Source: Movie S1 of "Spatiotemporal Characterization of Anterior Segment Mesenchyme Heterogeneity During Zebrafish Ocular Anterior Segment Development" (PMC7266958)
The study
The authors describe periocular mesenchyme, largely neural crest-derived cells that form much of the anterior segment at the front of the eye (cornea, iris, drainage structures). They film several transgenic reporter lines in living zebrafish embryos and compare them.

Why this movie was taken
It is the foxc1b reporter recording in the live-imaging set. A Tg[foxc1b:GFP] embryo, anaesthetised with tricaine and kept unpigmented with PTU, is embedded laterally in agarose and imaged at 28°C. Green is GFP; because GFP persists, it marks cells that have expressed the reporter at some point, not only those expressing it now. The paper notes that this line also gives signal in the developing lens region up to 32 hpf, which was not analysed. Single panel, 3D-rendered confocal z-stacks (75 µm deep, 3.5 µm steps, 20x), one every 10 min. The caption says 24–28 hpf, but the methods and figure suggest 24–48 hpf, so the end time is unsure. No clock or scale bar is visible in the frames seen.

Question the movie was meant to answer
Where are foxc1b:GFP cells in the anterior segment over time, and how do they move?

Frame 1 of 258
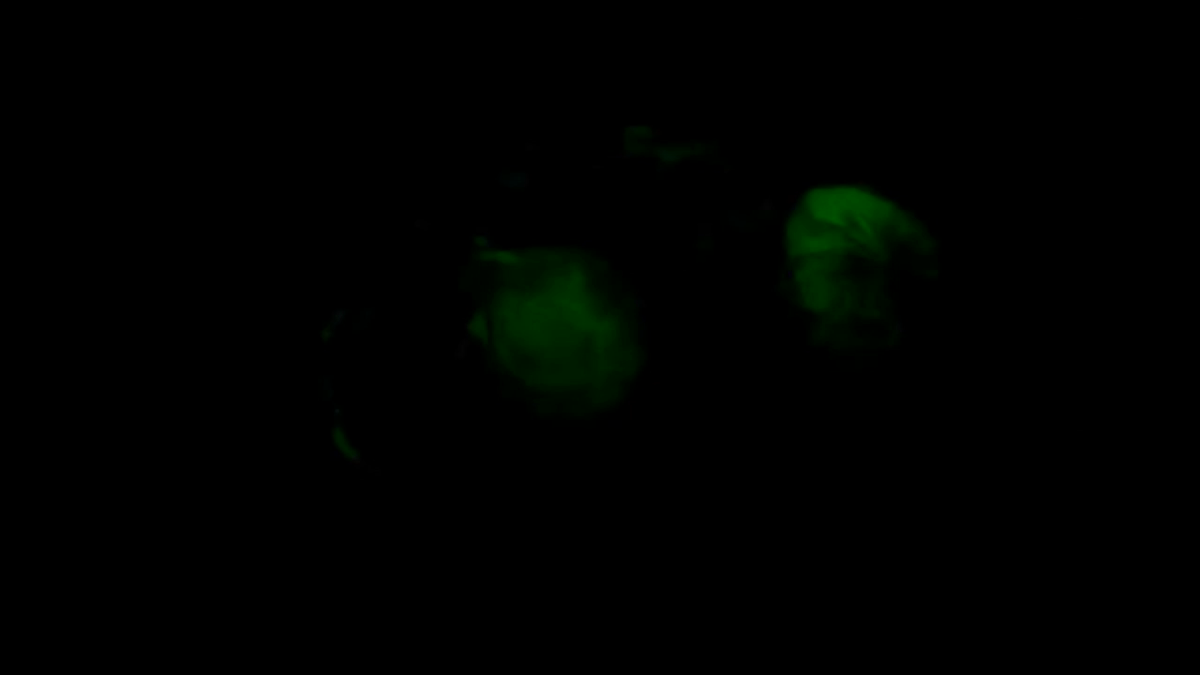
At about 24 hpf, the zebrafish eye is an optic cup around a young lens, with little mesenchyme yet in front of it. Periocular mesenchyme, mostly cranial neural crest, gathers around the cup and then moves over its rim into the space between lens and surface ectoderm, where it helps build cornea, iris stroma and drainage tissue. Foxc1b is a forkhead transcription factor tied to this mesenchyme; in humans, FOXC1 mutations cause anterior segment dysgenesis. The movie asks when and by what route foxc1b:GFP cells reach the anterior segment. GFP lasts, so a labelled cell may no longer be expressing the gene.

The reporter is now concentrated in two tissues, with few separate cells. The broad, diffuse rounded domain is probably the developing lens region, where this line is known to give signal, so I would not count it as mesenchyme. A few small, sharper, elongated profiles at its edge, and others in a sparse arc farther out, including a faint group along the probably dorsal rim, could be early periocular cells. The second, brighter domain beside the eye has streaks that converge on a darker centre, as elongated cells do in a placodal epithelium; it is probably the olfactory placode, which would make that side nasal, though no other landmark confirms it. Migration cannot be judged from one frame.

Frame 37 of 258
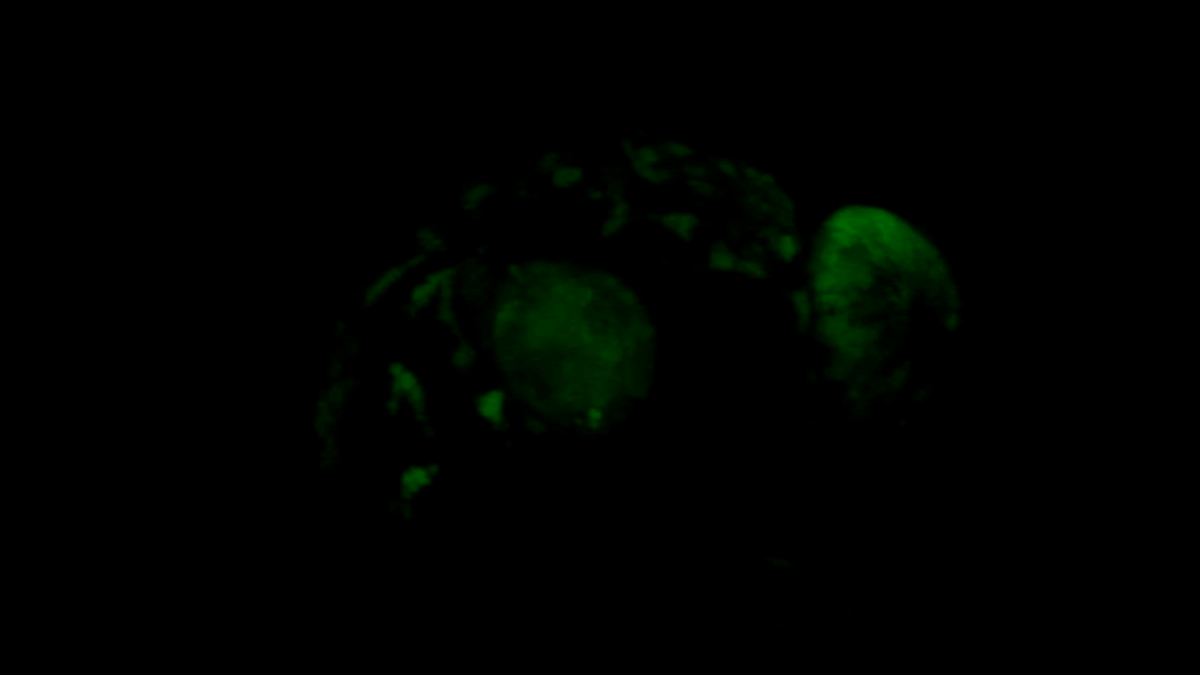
Foxc1b:GFP cells are now spreading over the optic cup, from its rim toward the lens. The clearest gain is on the temporal side, away from the probable olfactory placode, where the labelled area grows about fivefold from the first sharp image. Cells already present along the dorsal rim increase steadily, about twofold, and a new group builds up where that rim meets the placode, while the ventral half stays almost empty. Two temporal rim cells appear to shift inward and ventrally, changing between drawn-out and compact shapes, and another seems to pass ventrally along the lens border. This suggests individual crawling through the narrow space between cup and surface ectoderm, probably by repeated protrusion and contraction, and it fits other work in which eye-bound crest comes over the dorsal rim as single cells from about 22 hpf (PMC7323998). Division, newly accumulated GFP or tissue turning into the imaged depth could also add cells.

The lens domain stays broad, rounded and about equally bright, so I still read it as lens signal. The second domain more clearly shows elongated cells converging on a centre beside the eye, which supports a placodal epithelium, probably olfactory.

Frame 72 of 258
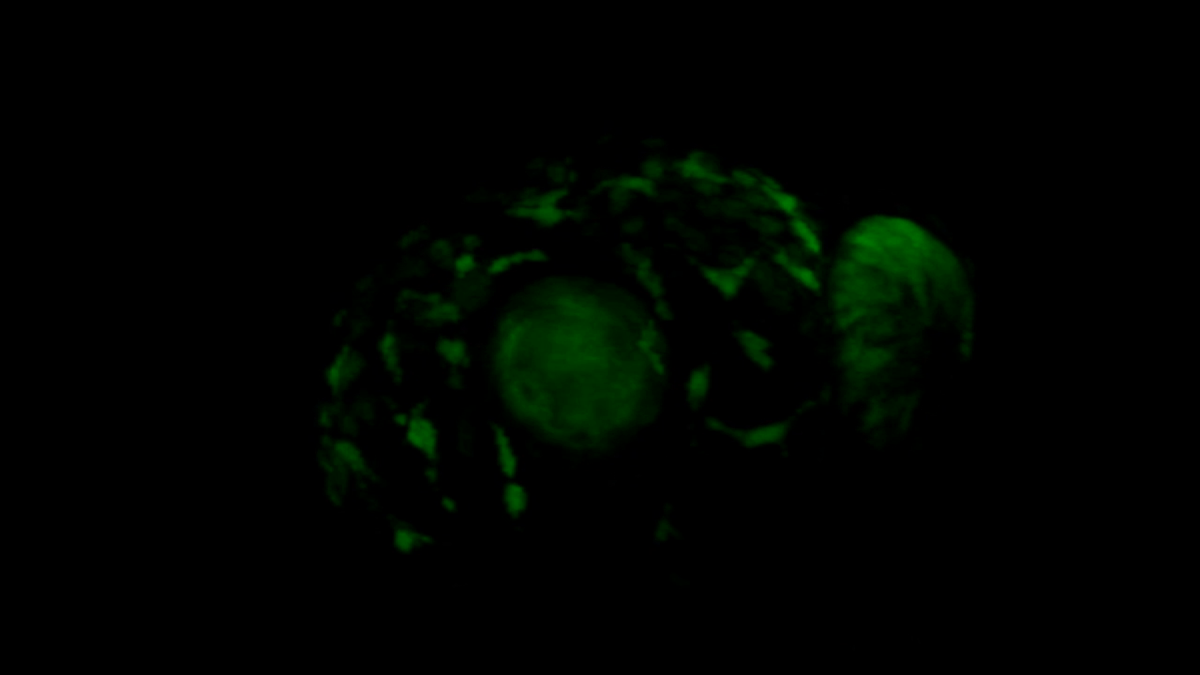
Foxc1b:GFP cells now spread down the nasal side as well and move around the lens toward the still sparse ventral eye, on both flanks. One cell leaves the rim beside the probable olfactory placode, puts out processes, stretches into a spindle and ends as a long crescent well ventral and inward. A second comes down from the dorsonasal rim, becomes compact and two-lobed, and two profiles then lie there; division is plausible, though an unseen neighbour could have arrived. A third profile lies bright over the nasal edge of the lens, becomes a beaded strand along that edge, and is probably the cell that then leaves its lower end, trailing a thin tail, and goes on into the empty tissue below the lens. The lens border may therefore serve as a track. On the temporal side, the cell at the lens border also keeps travelling ventrally.

These displacements exceed the slight shift of the whole head and differ from cell to cell, which favours active crawling, probably by actin-based protrusion and rear retraction. Dorsal rim cells have become more numerous and many lie along its curve, perhaps guided by the cup margin. The lens signal rises by a third to a half, from more GFP or a clearer view, while the placode changes little.

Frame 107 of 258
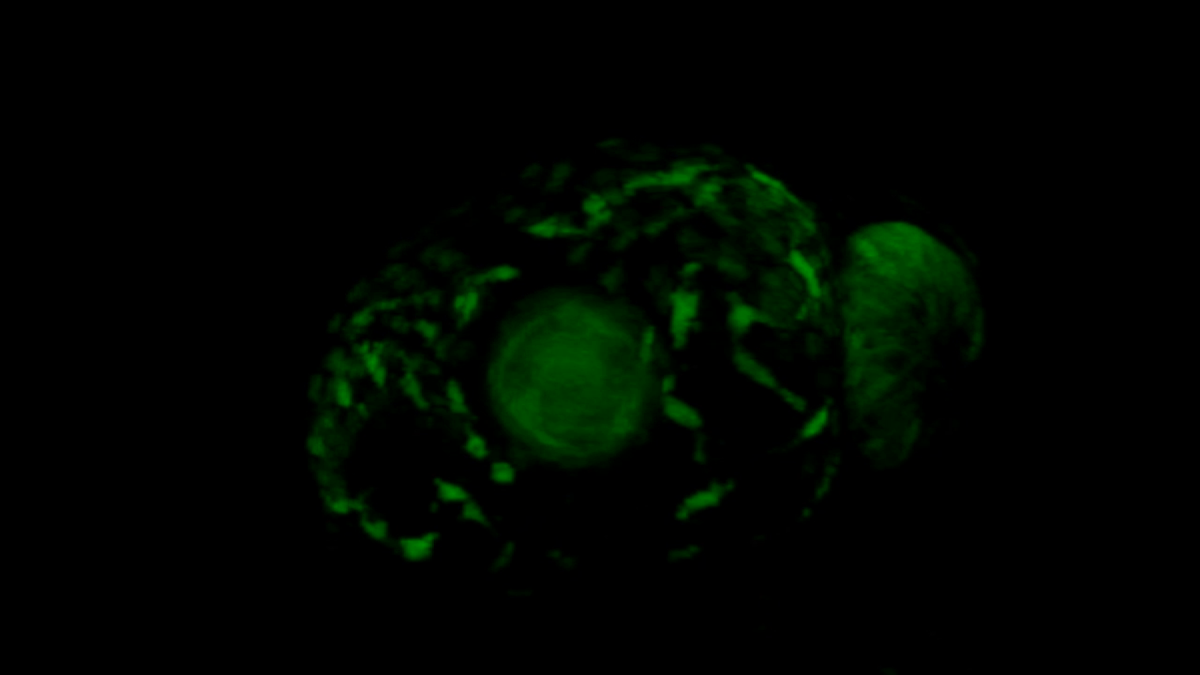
Foxc1b:GFP cells are closing in on the ventral eye from both flanks, and division probably adds to them. Below the olfactory placode, a cell that may be last note's crescent becomes elongated, then round and bright; two short profiles later sit close together there. Rounding before doubling is the pattern expected of mitosis, and it is stronger evidence than the earlier two-lobed cell, although chromosomes are not visible.

Other nasal cells pass down beside the lens, alternating between angular and spindle forms, while temporal cells extend long processes ventrally and later look shorter and more numerous. Small, dim profiles now reach the lower margin, leaving the ventral midline sparse rather than empty. Neighbours move unevenly and sometimes outward, so this looks like loosely coordinated individual crawling, probably with contact repulsion spacing the cells. Lens and placode hardly shift while the temporal cells shorten, so this is a change in the cells and not in the head's position, but the time between images still leaves identities uncertain.

The lens gains about another third in brightness, with the rise slowing, and shows clearer concentric arcs, consistent with elongating fibre cells. If the stages run evenly from 24 to 48 hpf, this slowing comes near 32 hpf, the last stage at which the paper reports lens signal.

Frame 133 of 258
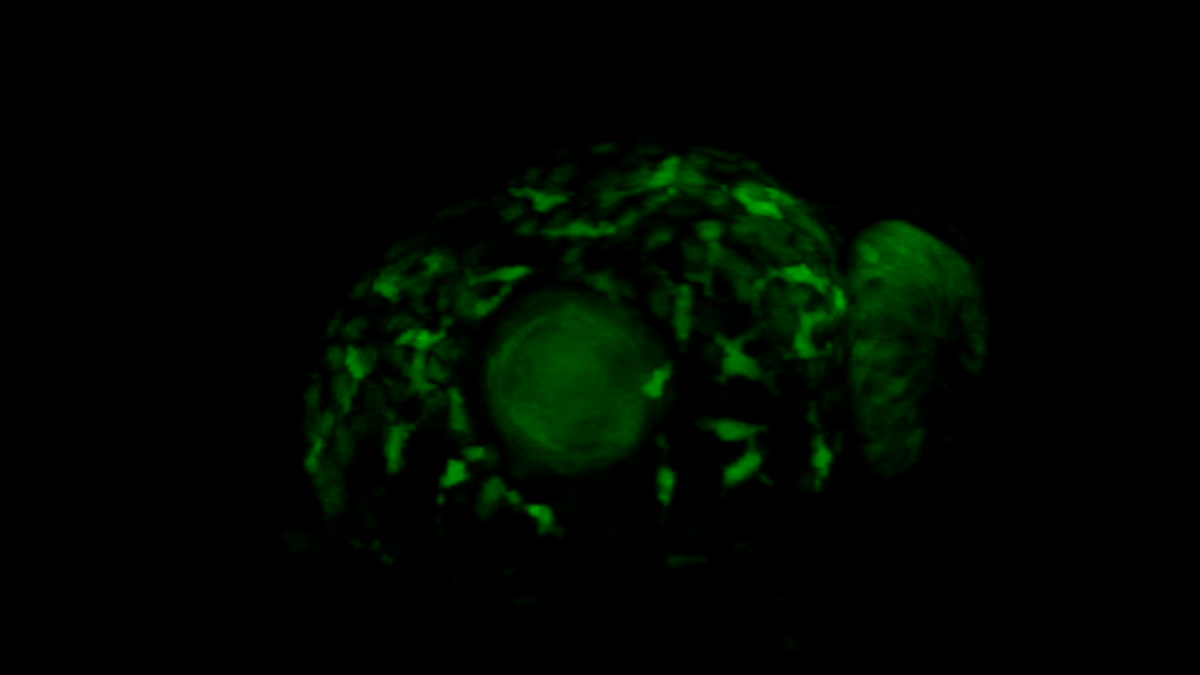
Foxc1b:GFP cells are now spreading into the gaps on both sides of the lens, and on the nasal side many have changed from spindles to branched, multipolar cells. The long nasal spindles first shorten and curve; angular cells with several thin processes later occupy that space. This suggests cells probing in several directions, with less persistent crawling. They stay separated, consistent with contact repulsion, though the movie cannot prove it.

Temporal cells also enter the formerly empty pocket beside the lens. Some stretch into a long strand around its lower border, then appear as short, compact profiles, so contraction or separation of touching cells is as likely as division. One nasal cell ends overlapping the lens edge, perhaps an early move toward the corneal space, but an earlier overlap there was brief.

The lower temporal margin has thinned, so ventral filling is less steady than my last note implied; inward movement or tissue tilt could explain this. The lens and placode signals changed little.

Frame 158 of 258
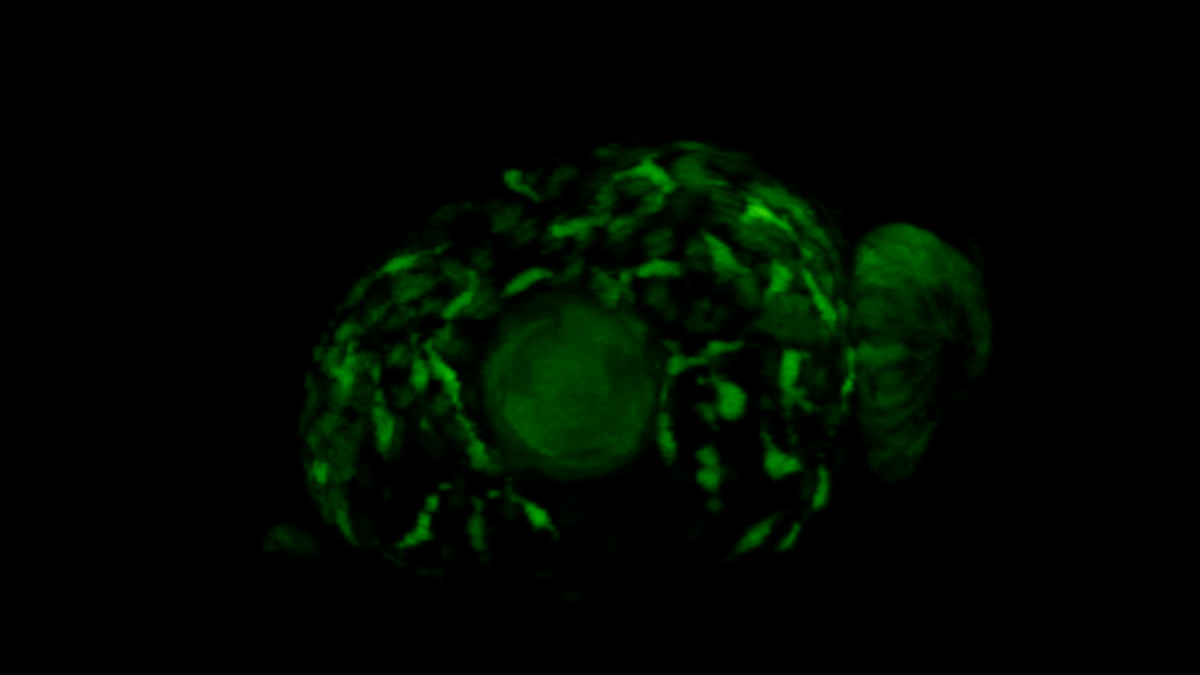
Foxc1b:GFP cells are now lining up beside the lens and extending toward the ventral eye, while the tissue directly below the lens stays nearly empty. The nasal cell that overlapped the lens did not continue across it: it shortened, then lay along the border, where a branched profile now lies. I therefore withdraw my suggestion of an early corneal entry; the lens edge may instead act as a track or barrier.

Nasal multipolar cells narrow into ventrally pointing spindles, and their processes briefly link neighbours into an open ring before the cells look separate again. Such brief contacts fit contact repulsion. One large branched cell elongates and ends rounded, possibly preparing to divide, though retraction would look similar.

Temporal cells form a long strand beside the lens, with separate spindles pointing ventrally below it. Spindles also occupy the nasoventral margin, apparently one becoming two, by division or arrival. Branching thus looks like a reversible steering phase rather than settling.

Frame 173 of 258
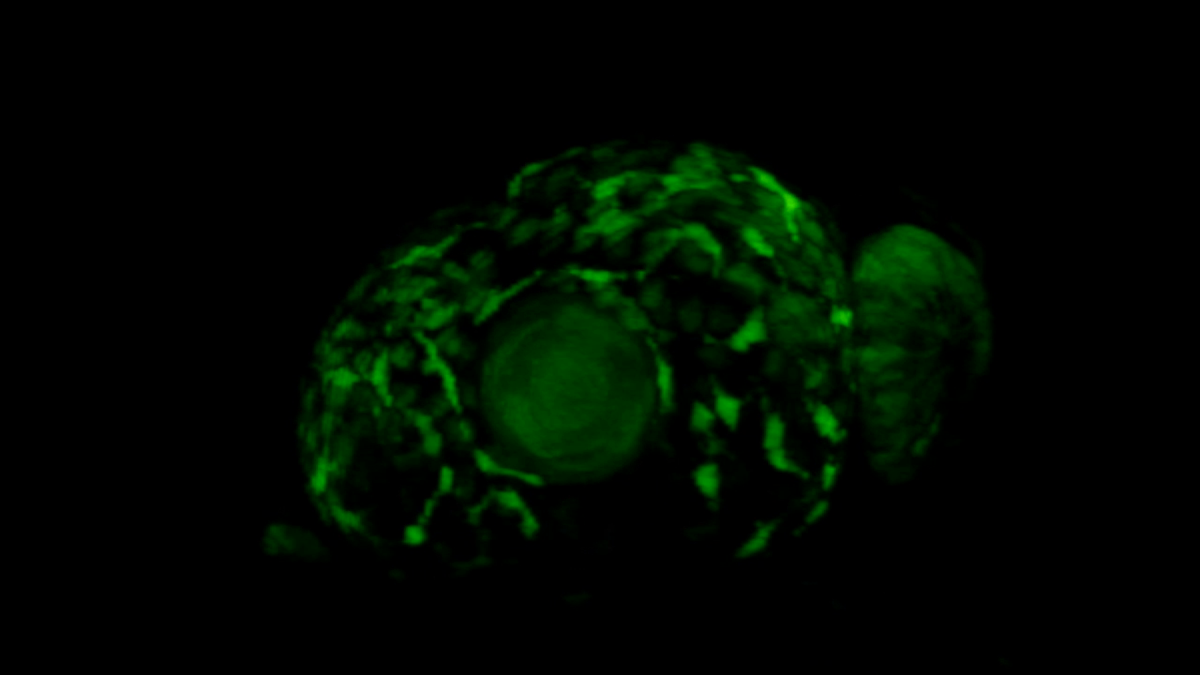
Foxc1b:GFP cells are now adding to their number by division and starting to wrap around the lens. The rounded nasal cell I suggested might be preparing to divide stays compact, becomes two touching bodies, then two separate angular cells. This rounding, doubling and separation is the clearest probable division so far, although chromosomes are unlabelled.

Its neighbour, which had bridged toward the lens border, lets go, stretches into a spindle and contracts into a compact cell nearer the nasal rim. Withdrawal after contact fits contact repulsion, but a tether releasing would look similar. The cell on the nasal lens border also ends more dorsally, so the border allows travel both ways.

On the temporal side, a compact cell lengthens along the lower lens edge, beginning to enter the gap beneath it. Dorsal cells also stretch along the lens curve, which favours the edge as a track, probably through matrix adhesion. The tissue farther below remains nearly empty.

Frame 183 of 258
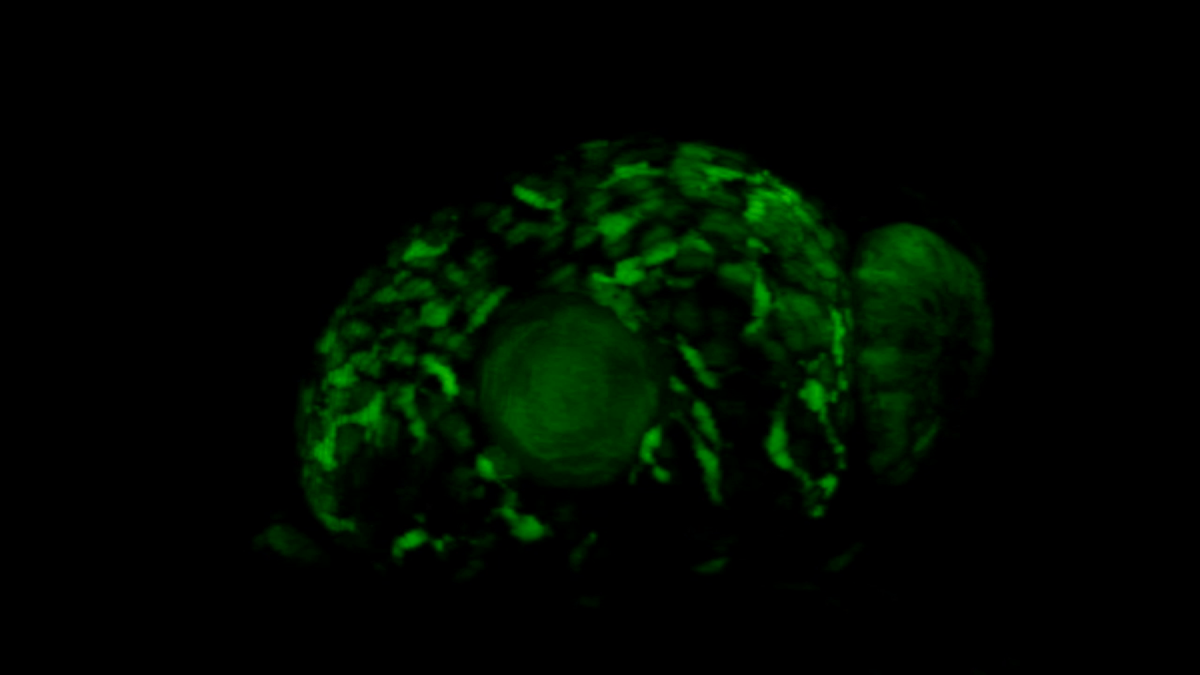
Foxc1b:GFP cells on the nasal side are repolarising into ventrally directed spindles. The compact, angular cells beside the lens, probably including last note's daughters, first become narrow or branched, then form a staggered file of roughly parallel spindles. This suggests resumed directional crawling after division, perhaps along aligned matrix. The recording repeats images, so only two clear updates occur here and exact lineages are uncertain.

The nasal lens-border cell probably slides ventrally, ending compact near the lower edge, which further supports two-way travel along this border. Nearer the placode, thin, beaded processes bridge neighbours around an open space, as in the earlier ring, so such contacts can re-form.

The temporal cell did not keep advancing beneath the lens: its extension persisted, then a compact profile remained at the lower border. I now read last note's entry as probing. Dim profiles farther below, including one under the lens, could be early ventral arrivals or deeper cells brought into view.

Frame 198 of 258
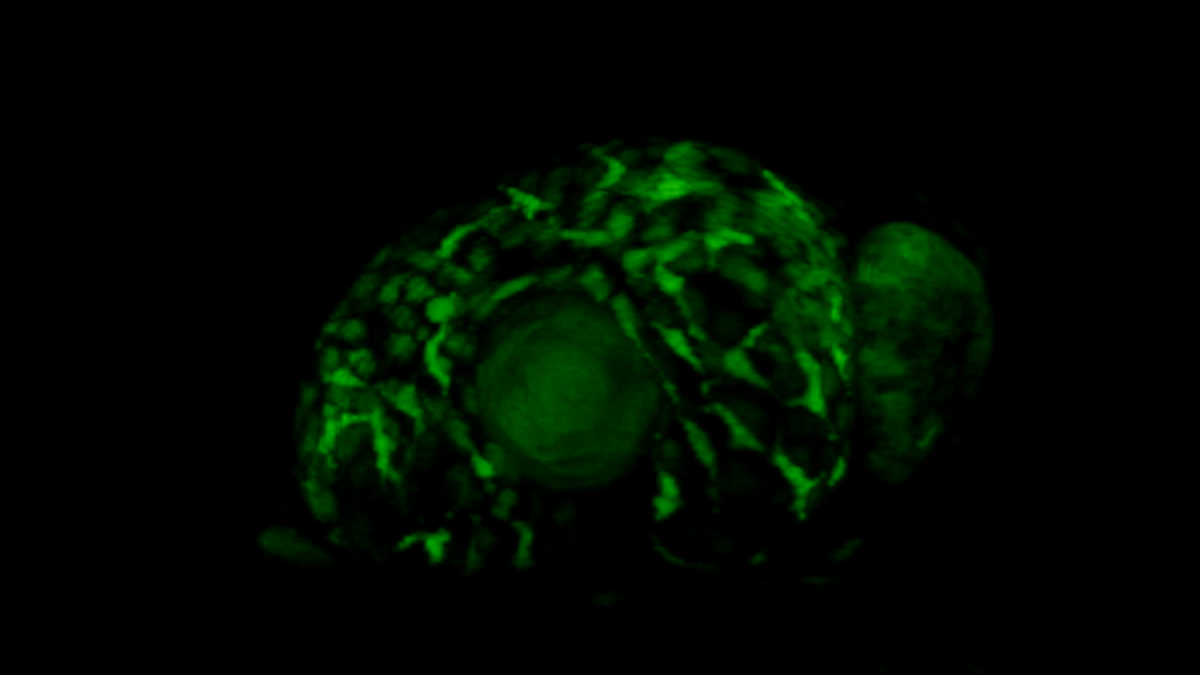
Foxc1b:GFP cells are now filling the dorsonasal gap and forming an arc around the upper lens, while the tissue below the lens stays sparse. Beside the placode, a triangular cell touching a neighbour stretches diagonally into the gap, then gathers its body at the ventral, lens-facing end, leaving a thin process behind. Protrusion followed by rear retraction is what active crawling predicts, and it happens within two clear updates.

At the dorsonasal lens border, a wedge-shaped cell narrows and sends a long, beaded process down the edge, while dorsotemporal spindles align with the same curve; both support the border as a track. The lower nasal border cell instead rounds up, lengthens and moves ventrally off the lens, so the track can be left.

A dorsal cell rounds up with a faint dark central line, possibly mitotic chromosomes excluding GFP. Several compact profiles appear nearby, but crowding hides which are daughters. The temporal cell at the lower border remains stalled.

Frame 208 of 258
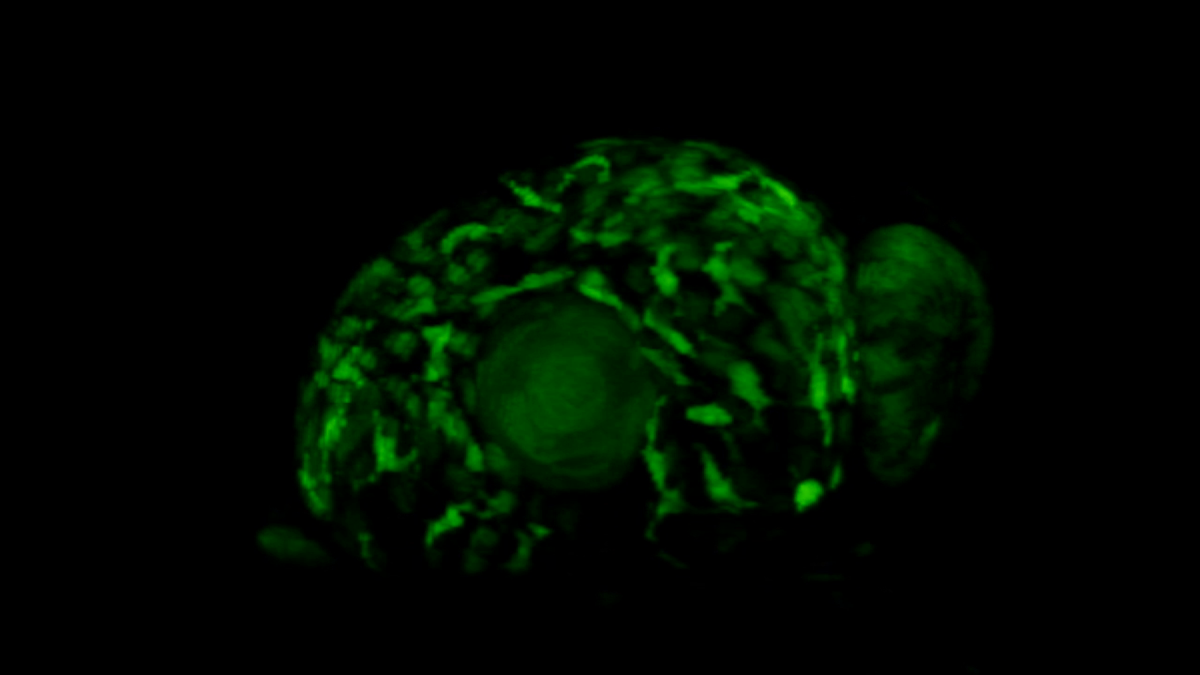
Foxc1b:GFP cells are now closing an arc around the upper lens, and at least one seems to crawl by sending its body after a long leading process. At the dorsonasal border, last note's beaded process thickens at its ventral end while a thin thread trails back to a branched cell above. That cell, or a neighbour, then flattens into a spindle behind it, so cells may be following one another along the lens edge. Dorsal spindles now nearly meet end to end there.

The lower nasal cell stretches out again, with one process up the lens edge and others pointing ventrally, so its departure from the border was incomplete.

Farther nasally, a branched cell below the placode draws in its processes and becomes round and bright, and a spindle closer to the lens shortens to an oval. Both could be preparing to divide, but no daughters are visible. Beside the placode, a cell narrows parallel to its edge. Temporal cells cluster below the lens, one pointing toward the midline, which remains nearly empty.

